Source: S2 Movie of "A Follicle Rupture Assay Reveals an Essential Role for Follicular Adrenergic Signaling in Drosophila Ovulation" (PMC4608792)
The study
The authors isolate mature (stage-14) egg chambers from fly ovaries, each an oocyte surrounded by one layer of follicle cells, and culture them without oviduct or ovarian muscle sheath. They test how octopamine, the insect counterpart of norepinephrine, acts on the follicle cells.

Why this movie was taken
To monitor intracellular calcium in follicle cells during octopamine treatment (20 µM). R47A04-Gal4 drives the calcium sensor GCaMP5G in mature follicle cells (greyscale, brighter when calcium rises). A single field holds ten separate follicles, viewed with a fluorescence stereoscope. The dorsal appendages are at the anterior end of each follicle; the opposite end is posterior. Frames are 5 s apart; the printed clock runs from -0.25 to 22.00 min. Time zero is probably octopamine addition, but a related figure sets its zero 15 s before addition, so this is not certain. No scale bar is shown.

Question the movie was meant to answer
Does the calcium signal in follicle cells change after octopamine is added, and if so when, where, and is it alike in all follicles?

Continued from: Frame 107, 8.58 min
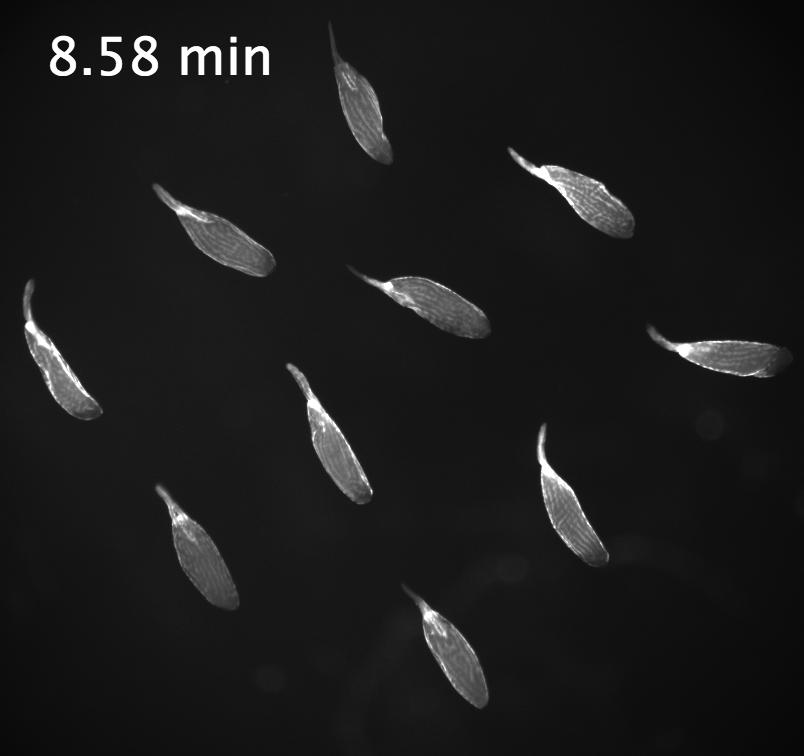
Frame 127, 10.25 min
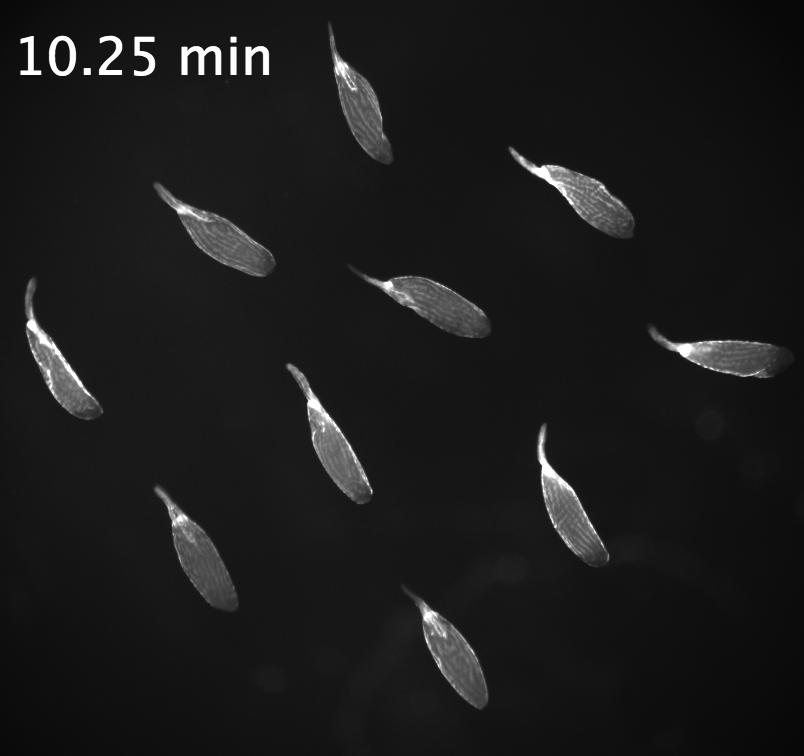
Nine follicle layers hold a calcium plateau, but the cells of one outer follicle pause and recover. In that follicle, beside the long edge follicle, GCaMP5G over the body falls from about 8.3 min, has lost more than half of its rise by 9.1-9.3 min, and is largely back by about 10.1 min. The follicle hardly moves, the appendage base stays bright and the other follicles show no matching dip, so body-cell calcium fell and returned while octopamine stayed in the bath. A shared fall and recovery lasting nearly two minutes suggests a slow oscillation, perhaps as IP3 receptors inactivate and recover or stores empty and refill.

Elsewhere the lasting brightness is unlikely to be sensor lag, because GCaMP5G releases calcium within about a second and earlier flashes faded quickly. Pumps must be removing calcium continuously, so release and entry, perhaps through store-operated channels, probably keep pace. The first two responders have now been raised for nearly seven minutes.

The third responder's dim tip does not advance, and no posterior end visibly opens. Sustained calcium is therefore not immediately followed by rupture, which fits slower downstream steps such as protease activation and matrix breakdown.

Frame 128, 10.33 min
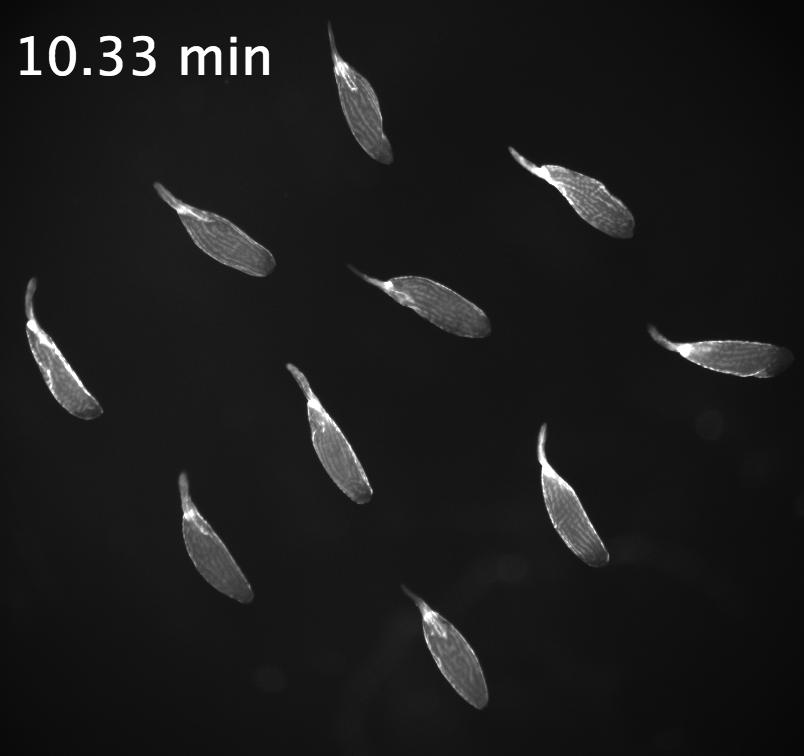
Calcium stays on its plateau in all ten follicles. The only change is that one outer follicle, on the side nearest the long, narrow edge follicle, abruptly shifts and rolls within 5 s. Its body moves by roughly a tenth of its length, about 60 µm if the egg is 0.5 mm, and the bright anterior patch that faced us now lies along one flank, so this is a change of viewpoint rather than a redistribution of calcium.

The follicle cells probably did not drive the jump. The muscle sheath is gone, and the other nine follicles stay still, so a local disturbance or release from a point of sticking to the dish is likelier than general flow. A sudden release of tension from a tearing layer could also move a follicle, but its outline remains closed and no oocyte emerges.

The roll is informative: the newly exposed side shows GCaMP5G about as bright as the side seen before, suggesting that calcium is raised around the circumference of this layer.

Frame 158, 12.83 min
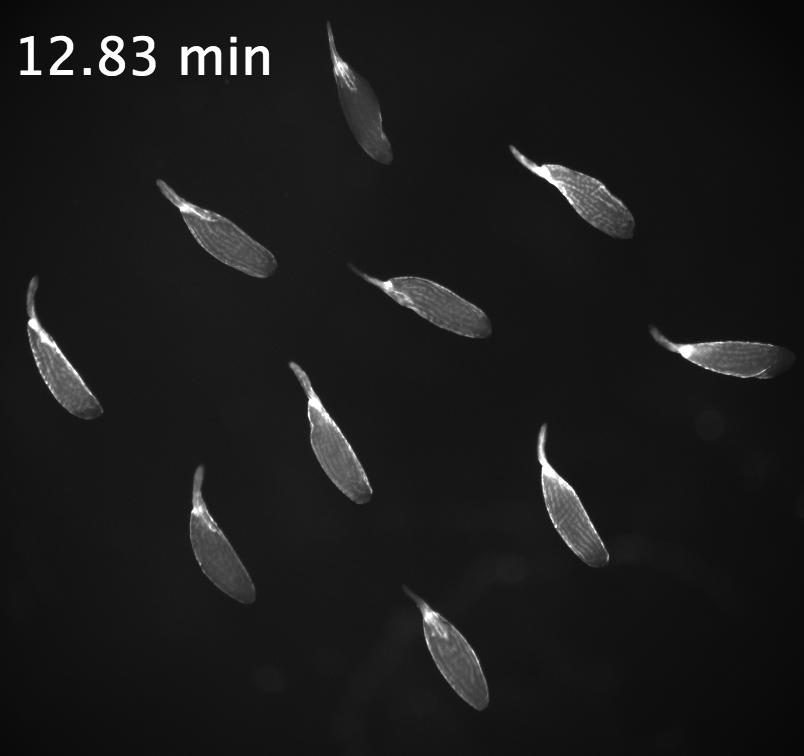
Body follicle cells in one layer have let their calcium fall while octopamine is presumably still in the bath. In the follicle at the far end from the first responders, which was also the last to respond, GCaMP5G still fills the body at 11.58 min, weakens from about 12.00 min, first behind the appendage base and then farther back, and is near its lowest by 12.83 min. Cells around the appendage base stay bright, and the posterior tip and one flank keep a weaker signal. The follicle barely moves, so calcium has probably fallen, with pumps now outpacing release and entry. Receptor desensitization, closing IP3 receptors or store depletion could cause this. Lost cells or leaked sensor would look similar, so recovery would be telling.

This is the second such fall: the outer follicle's body cells dipped near 9.2 min and recovered, also with a bright appendage base, so a pause is a real possibility here. The other nine remain raised. In the long edge follicle the concave flank fills out and the body becomes wider and convex, so its fading flank patches come with a change of shape or a slow roll. No layer has visibly opened.

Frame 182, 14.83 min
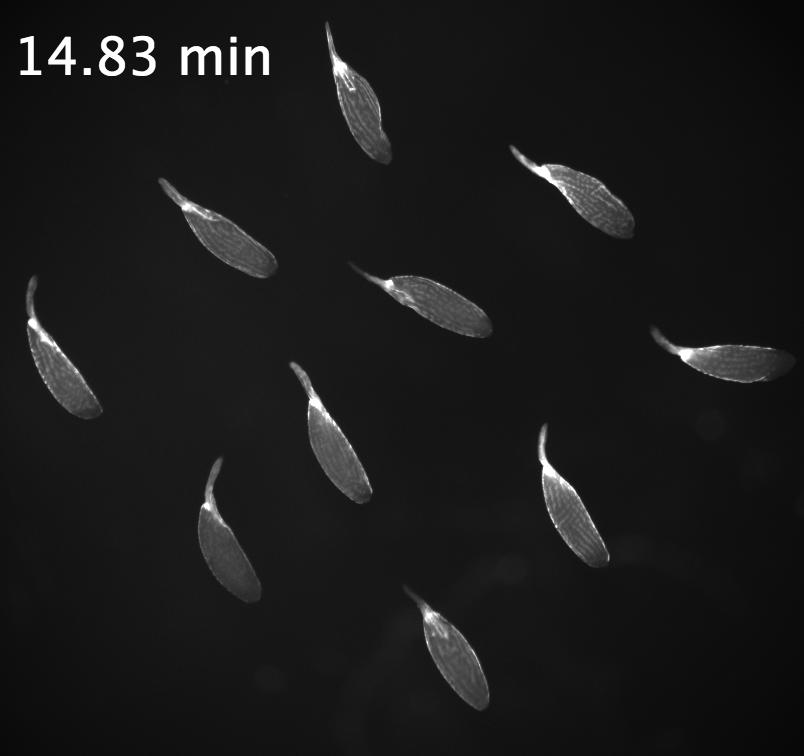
Follicle cells in the follicle at the far end from the first responders have raised calcium a second time, so their fall was a pause. GCaMP5G is still low over the main body at 13.08 min; bands reappear beside the appendage base on one flank at 13.17 min, spread back along that side and fill most of the visible layer by about 13.7 min, and it stays bright through 14.83 min. Recovery with little movement argues strongly against lost cells or leaked sensor.

The body refills within about half a minute, compared with about a minute the first time, so its cells were probably still primed by octopamine. It refills from the anterior, where cells had stayed bright, although its first response began posteriorly, so cells with high calcium may restart their neighbours. A shared pause and return, like the outer follicle's earlier one, suggests slow oscillation, perhaps as IP3 receptors recover or emptied stores refill.

The other layers keep their calcium raised, although one outer follicle looks dimmer over its body; it shifts and rolls after 14.50 min, so a true decline is uncertain. No layer has clearly opened.

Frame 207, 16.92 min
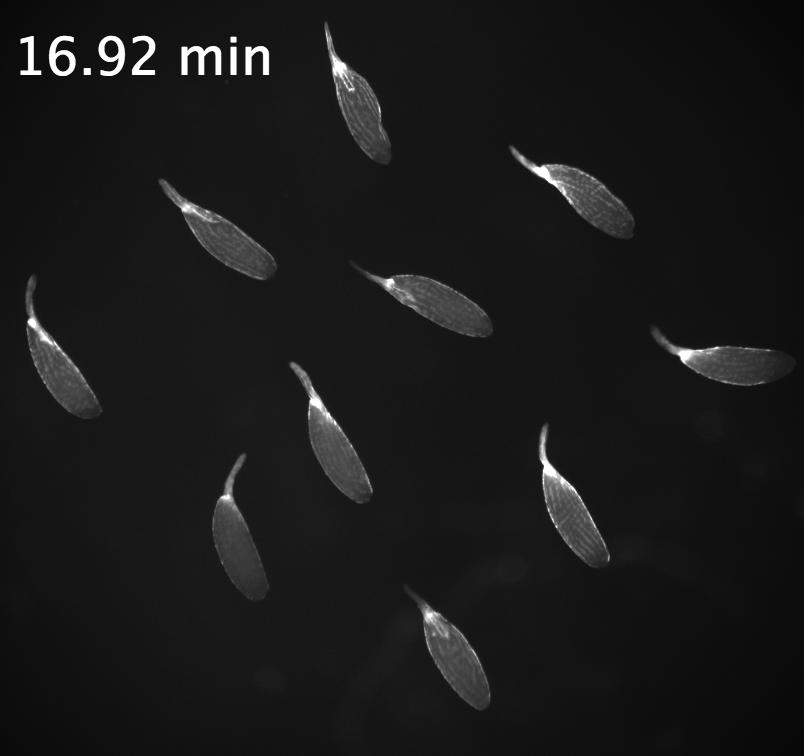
Follicle cells in the outer follicle that was dimming have probably let calcium fall over most of the main body, while the other layers largely hold theirs. That follicle turns until about 15.9 min and then lies almost still, yet its newly exposed face has the same weak, smooth GCaMP5G signal through 16.92 min. All ten bodies dim together by about 12-21% since 14.83 min, so dimness alone proves little; bleaching and small field-wide changes in brightness contribute. The better sign is the loss of the banded cell pattern, which the other layers keep. Cells at its appendage base remain brighter, as they did during the two earlier pauses, perhaps because calcium removal or receptor levels differ along the layer. No recovery has appeared, so this could be a long pause or the end of the plateau.

The first two responders still show bright bands after about 13.5 min. Over the same period the follicles are becoming slightly broader and rounder, most clearly the long edge follicle. Water uptake by the oocyte is a possible reason. No layer has visibly opened, so prolonged calcium elevation has not yet been followed by rupture here.

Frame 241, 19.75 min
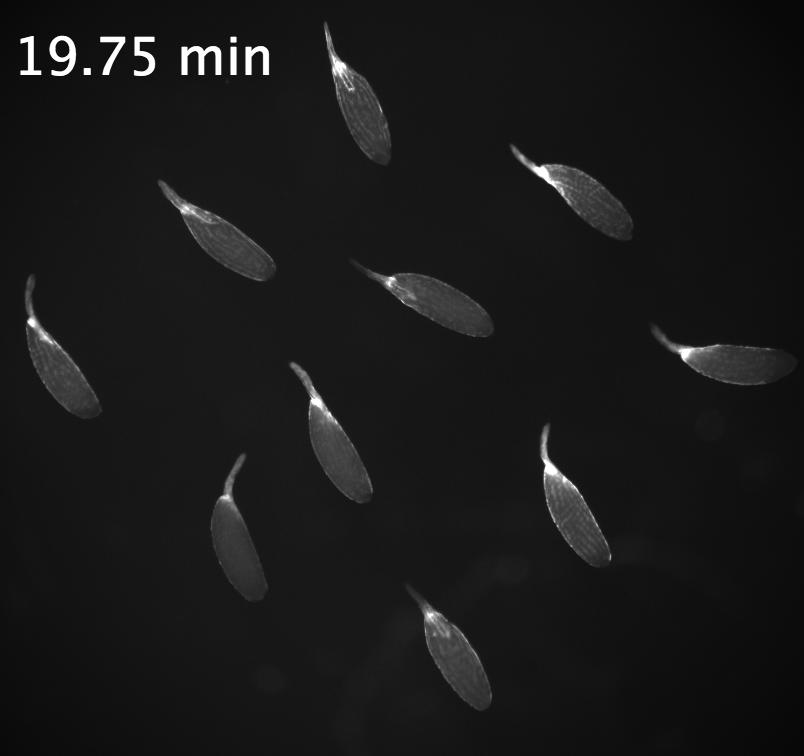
Most layers still show banded GCaMP5G, so their cells probably hold raised calcium, now for about 16 min in the first two responders, and no new wave or second layer-wide rise appears. The evidence is weakening, because bleaching has brought mid-body brightness to or below each follicle's own starting level. The outer follicle that had dimmed does not recover: its main body stays weak and smooth to 19.75 min, while cells at its appendage base stay brighter. The two earlier pauses each lasted a minute or two, so this much longer low phase probably marks the end of the plateau in these body cells, through receptor desensitization or weaker calcium entry, although late recovery remains possible.

The body of the nearest central follicle has also lost most of its bands, so its cells are probably following.

The notch in the flank of the last responder smooths out by about 18.3 min. It is part of a general change: the follicles keep filling out, their dents disappear and their bodies widen gradually. Rolling would not widen them all, so the oocytes are probably taking up water, as dehydrated oocytes do in hypotonic fluid (PMC8331238). No oocyte emerges, and no layer has visibly opened.

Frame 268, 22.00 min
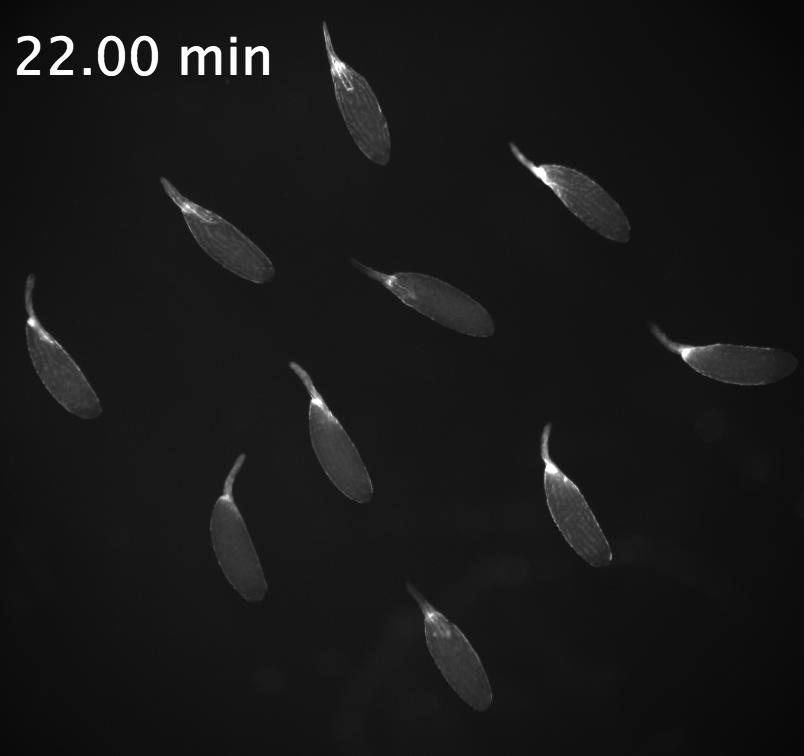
Body follicle cells in a second central follicle, the upper one, are probably leaving the calcium plateau. Their GCaMP5G bands have grown steadily fainter and the body is weak and smooth by 22.00 min, while cells at the appendage base remain brighter. The quick dimming between 20.3 and 20.9 min is shared by the whole field, so it is an imaging change rather than a sudden fall in calcium. The lower central follicle is now equally smooth, and the outer one that faded earlier has not recovered. Body cells thus appear to desensitize or lose calcium entry sooner than anterior cells.

Several other layers keep visible bands, including the neighbour of the lowest follicle after nearly 19 min, so some elevation probably persists; the lowest itself is fading towards smoothness. Every mid-body is now dimmer than before its response, and bleaching prevents a firm estimate. All ten follicles responded, but with different delays, starting sites and durations. Without an untreated control, the movie alone cannot prove octopamine caused this.

All ten bodies have also widened since about 14 min and look smooth and full. No layer has visibly opened. The timing may simply be too early: in the paper's rupture movie with 20 µM octopamine, posterior tips become bare at about 25 min on its clock and several layers come off between about 29 and 35 min.

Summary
A mature follicle is an oocyte inside one layer of follicle cells, which must open posteriorly at ovulation. With no nerves or muscle present, the calcium changes arose within the follicles. Early activity was local: one anterior surge began at 0.17 min, before the medium first moved at 0.33 min, and had gone by 2.42 min. Layer-wide responses then began one follicle after another, from about 3.0 min in the first two to 7.2 min in the last, in an order running across the group; all ten were engaged by 8.17 min. Some layers filled behind a moving front; in others, scattered patches merged. Calcium then stayed raised for minutes, probably because release and entry balanced removal. Two bodies paused and recovered: one near 9.2 min, the last responder near 12.8 min. By 22.00 min three bodies look weak and smooth, and a fourth is close; bleaching hides how much elevation remains elsewhere. The follicles also filled out. No layer visibly opened; any link from calcium to Mmp2 and rupture lies beyond this movie.

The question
Yes, follicle-cell calcium rises in all ten follicles after time zero, but not alike. At -0.25 min the layers are dim; at 4.17 min two are bright, with a third starting weakly; at 6.33 min only the top one has no layer-wide signal, and it responds from 7.17 min. Starting sites differ: posterior in the first two, anterior, flank or both ends in others. Most of the visible layer becomes involved. Duration also differs, as 12.83 min (one body paused) and 22.00 min (several dim) show. The movie clearly answers when, where and how alike. It answers only partly whether octopamine is the cause: there is no vehicle control, and the addition time is uncertain, though the movement at 0.33-0.50 min is the likeliest sign of it.

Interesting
1. Calcium fronts crossed some layers at roughly 6-13 µm/s, assuming a 0.5 mm egg, while other layers filled from separate sites. Cells may relay calcium once near threshold. Confidence is moderate, since graded sensitivity could mimic a wave. Knocking down gap-junction innexins and applying octopamine locally would test this.

2. Cells at the appendage base stayed bright when body cells paused or faded, at 9.2, 12.83 and 22.00 min, and the last responder's body refilled from that end at 13.2 min. They may desensitize less, remove calcium more slowly, or restart their neighbours. The pattern is clear, the cause uncertain: thicker tissue or more sensor could contribute. A ratiometric sensor, Oamb knockdown and octopamine washout would help.

3. All ten follicles became wider between 14 and 22 min, by about 4-14%, while dents filled, including the top follicle's notch and the third responder's oblique edge, which was present from the first frame. Rolling cannot widen all ten. Oocytes may be taking up water, which in other work swells dehydrated mature oocytes (PMC8331238). The rounding is well supported, its cause and any link to octopamine are not. The same measurement without octopamine, and calcium imaging in the oocyte, would test this.

